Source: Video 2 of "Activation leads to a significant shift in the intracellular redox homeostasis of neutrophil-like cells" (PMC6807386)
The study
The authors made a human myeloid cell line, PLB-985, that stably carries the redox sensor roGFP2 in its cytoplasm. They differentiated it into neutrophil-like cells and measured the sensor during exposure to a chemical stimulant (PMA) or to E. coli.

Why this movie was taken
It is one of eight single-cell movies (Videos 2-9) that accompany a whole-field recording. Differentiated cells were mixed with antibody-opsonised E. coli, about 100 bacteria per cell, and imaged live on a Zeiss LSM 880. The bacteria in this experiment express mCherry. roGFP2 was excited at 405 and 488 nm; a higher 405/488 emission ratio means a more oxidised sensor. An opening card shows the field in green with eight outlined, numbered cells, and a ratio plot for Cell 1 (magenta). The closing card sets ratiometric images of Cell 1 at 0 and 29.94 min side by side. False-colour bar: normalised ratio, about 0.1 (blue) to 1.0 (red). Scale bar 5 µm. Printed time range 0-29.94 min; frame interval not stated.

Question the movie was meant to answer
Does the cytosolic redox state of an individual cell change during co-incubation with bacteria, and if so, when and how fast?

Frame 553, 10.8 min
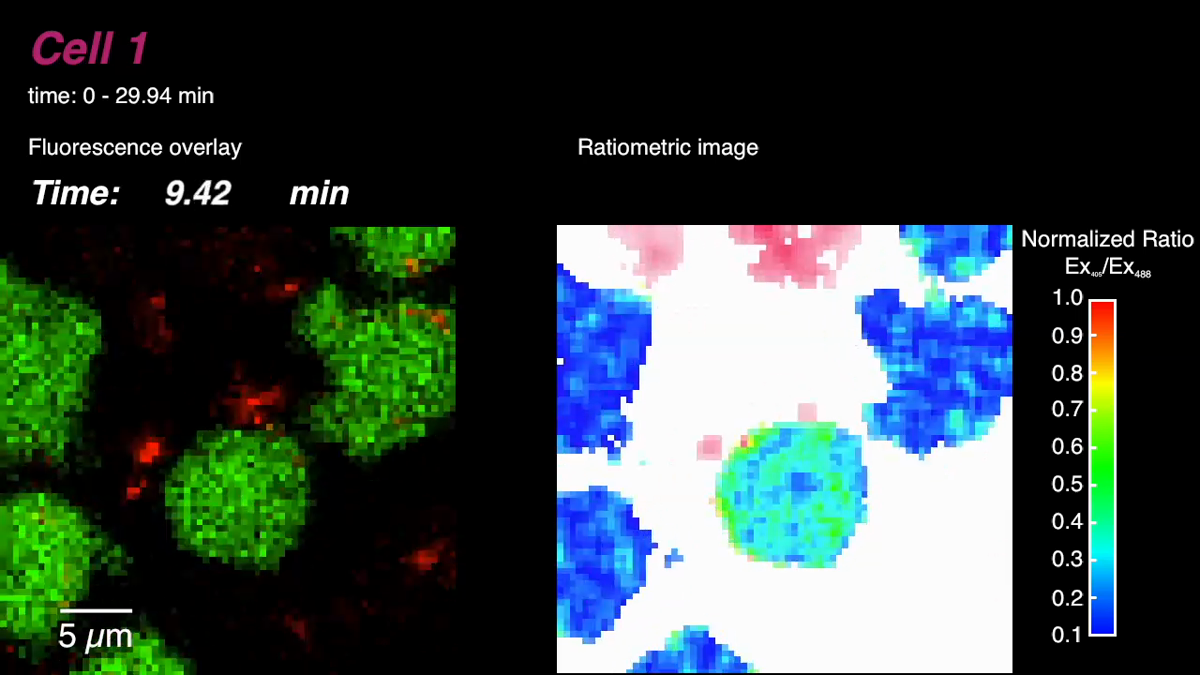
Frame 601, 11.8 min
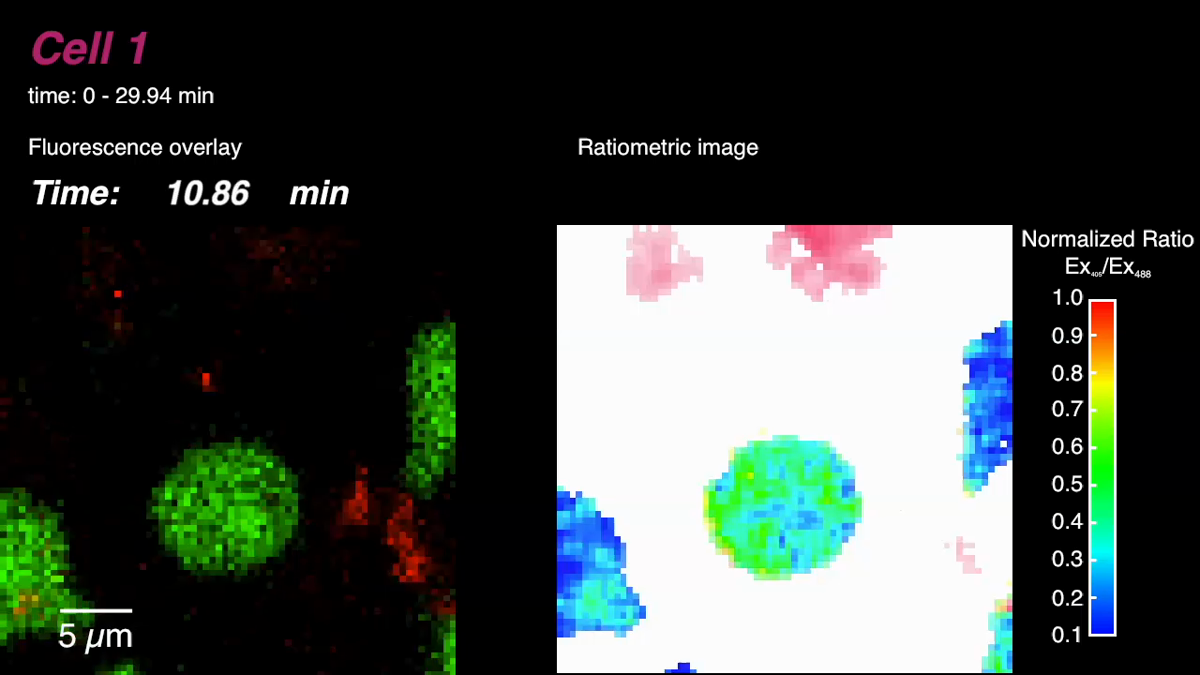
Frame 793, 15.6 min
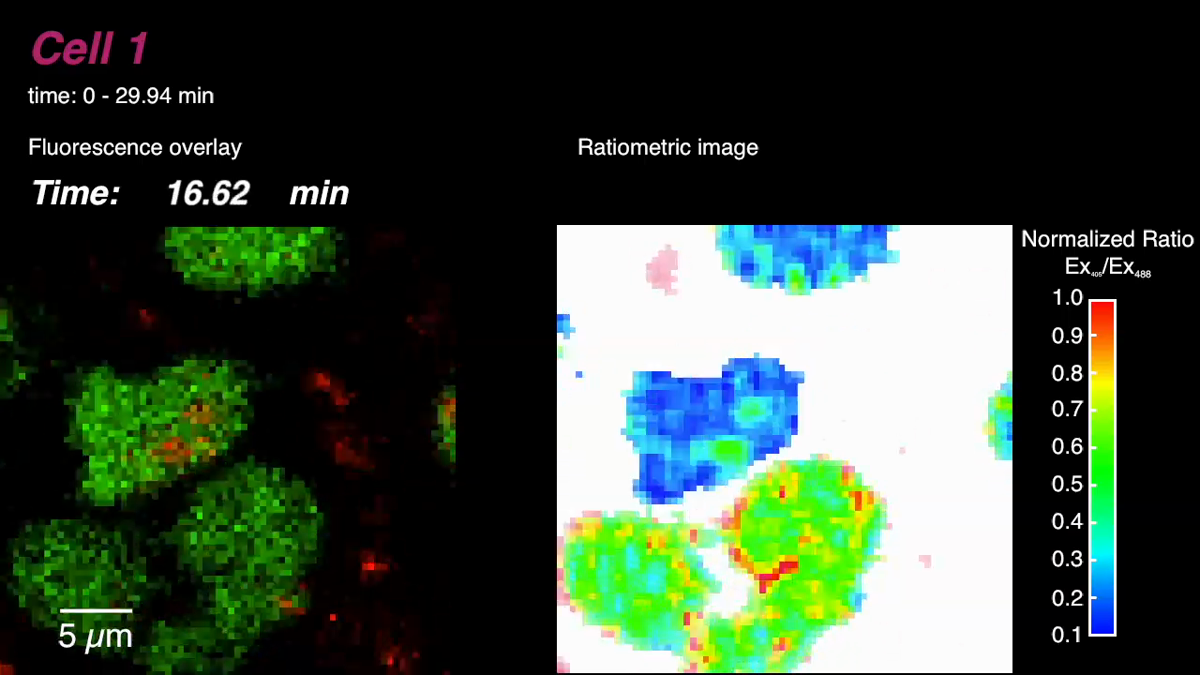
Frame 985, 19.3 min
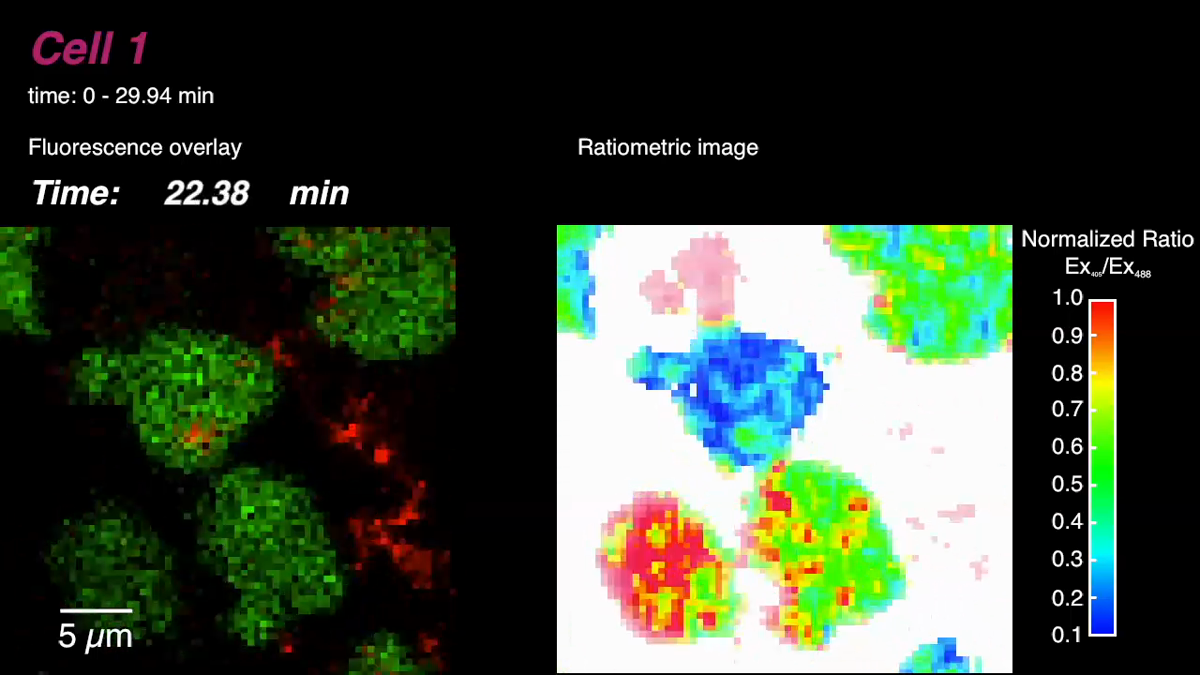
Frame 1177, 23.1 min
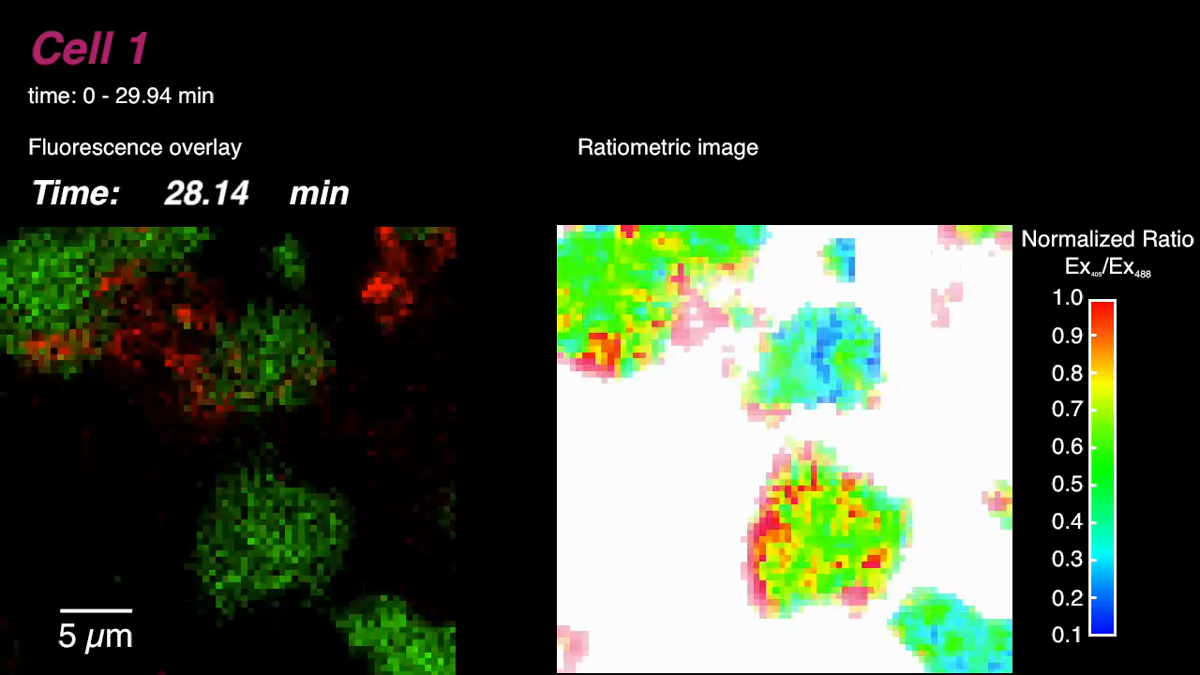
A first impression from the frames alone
A bacteria-bearing cell stays reduced for about 10 min next to strongly oxidised cells. Seen: this probably single, tracked cell carries overlapping E. coli signal from about 13.7 min, and the signal moves with it through shape changes. Its cytosol stays near 0.2 until about 24 min, although it lies against Cell 1 at about 0.65. Cell 1 oxidised with no persistent bacterium in view. Inference: bacterial load and cytosolic oxidation may be uncoupled, because this cell has better reducing capacity, its phagosomes retain oxidant, its oxidase is weak, or the bacteria are only bound. It also argues against simple spread of oxidant through the medium.

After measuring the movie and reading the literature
Bacteria-carrying immune cell oxidises only after a delay
One neutrophil-like cell that carried bacterial signal for about 12 minutes kept a nearly fully reduced interior and then slowly oxidised, while the featured cell beside it showed less bacterial signal, seen earlier, and oxidised sooner; whether the bacteria were inside either cell was not tested.

What is missing comes first. The movies cannot show whether the bacteria are inside, since there is one optical plane and no outside stain, and the delay was measured in only two cells of one recording.

The cell above Cell 1 does what the first reader saw. It gains clear mCherry signal by 12 min and keeps it through many shape changes. Away from the bacteria its ratio is 0.19-0.22 from 12 to 23 min, beside Cell 1 at up to 0.7. It is late and not exempt: the ratio climbs to 0.36 at 28-29 min.

Cell 1 was not free of bacterial signal. A rod-sized cluster overlaps its upper edge and moves with it from 0.8 to 2.4 min, and another is at its rim on and off at 7.1-8.4 min, as oxidation starts. The lags are therefore near 6.7 min and at least 12 min. The reader's contrast survives in weaker form: Cell 1's visible load is small (11 px at most) and absent from 2.6 to 6.9 min, yet it oxidised first. In this one pair, visible load and order of onset are opposite.

The whole field makes the neighbour look ordinary. Bacteria-positive cell-frames are below 0.3 in 92% of 272 at 10-15 min, 64% of 279 at 15-20, 39% of 293 at 20-25 and 8% of 374 at 35-40 min. Load and ratio correlate weakly but positively in all ten 5-min bins to 50 min (rho 0.11-0.39). Against that, before 20 min bacteria-negative cell-frames are more often above 0.45 (for example 14 vs 2% at 10-15 min); faint high-ratio objects may add to this. These are repeated measures from one dish, so the coupling is descriptive.

Location is suggestive only. Depth-matched green on the bacteria is 0.81, at 1.8 µm from the outline, but the simpler one-minute comparison ranges from 0.58 to 1.25. The higher ratio at the bacteria is best taken as mixed signal, because free bacteria read about 1.0 with hardly any sensor.

The source paper reports non-synchronised onset and links oxidation to phagocytosis (Figs 3 and 4, text); I found no per-cell lag or load in the parts read. The earlier paper from the same group shows E. coli oxidised within seconds of uptake. What is left as new is one delayed cell and two approximate lags. Late engulfment, weak oxidase and strong buffering remain untested and cannot be told apart here.

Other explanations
The readings overlap, so the values do not sum to 1. 
1. Bacteria bound or incompletely engulfed until late (about 0.35). For: no inside/outside control; clusters shift and fade near 18.5-19 min; the green dip is not steady across bins. Against: about 12 min of co-movement, 1.8 µm depth and a depth-matched dip to 0.81. 
2. Strong reducing capacity or weak oxidase in this cell (about 0.25 as a contributor). For: slow later rise, about 0.12 in 4-5 min. Untested. 
3. Phagosomal oxidant confined to the phagosome (about 0.1). For: higher ratio at the bacteria. Against: free bacteria read about 1.0 with almost no green, so mixed signal suffices. 
4. Visible load does not set onset time (about 0.2). For: the order in this 1 pair; weak rho; the bacteria-negative oxidised cell-frames before 20 min. Against: positive rho in all bins and the higher ratio of positive cells from 25 min; load is seen in one plane only. 
5. Tracking swap or display artefact (about 0.05). Against: continuous track, and both colours on the same map in the same frames. 
6. Oxidant spread through the medium as the main driver (about 0.1). Against: the neighbour stays low beside oxidised cells for about 10 min. For: it does oxidise later, and some cells with no visible bacterium oxidise.

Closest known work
Nearest opened: PMC6807386, the source: same recording and same asynchrony. Left as new: one tracked bacteria-positive cell that stays reduced for about 12 min, and two approximate overlap-to-onset lags. PMC5839695 (opened at passages): same cell line and E. coli, sensor inside the bacteria, which oxidise within seconds of uptake; here the host cytosol rises minutes after visible association. PMC10952784 (opened by keyword only): no useful passage on delay. PMC7751761 and PMC12367685 (not opened): NOX2 dynamics in PLB-985 cells, and single-cell metabolic heterogeneity of neutrophils.

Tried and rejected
A fixed red threshold scored 87% of whole-field cells as bacteria-positive in the first 5 min through green crosstalk, and gave mostly negative correlations early on. Red minus a green-scaled term replaced it; it picks up the bacterium visible in Cell 1 and reads 0-2 px in most frames between the two contacts. A check used the uncorrected threshold for location; the corrected one in a check can favour low-green pixels, so neither dip is decisive. Automatic tracking of Cell 1 merged with the lower-left cell at times after about 18 min, so its late values in a check are approximate; the published curve agrees. Local ratio excess at bacteria was set aside as mixed signal. Per-cell onset in the whole field was not tracked. Bleaching affects all cells and does not explain one low cell beside high ones.

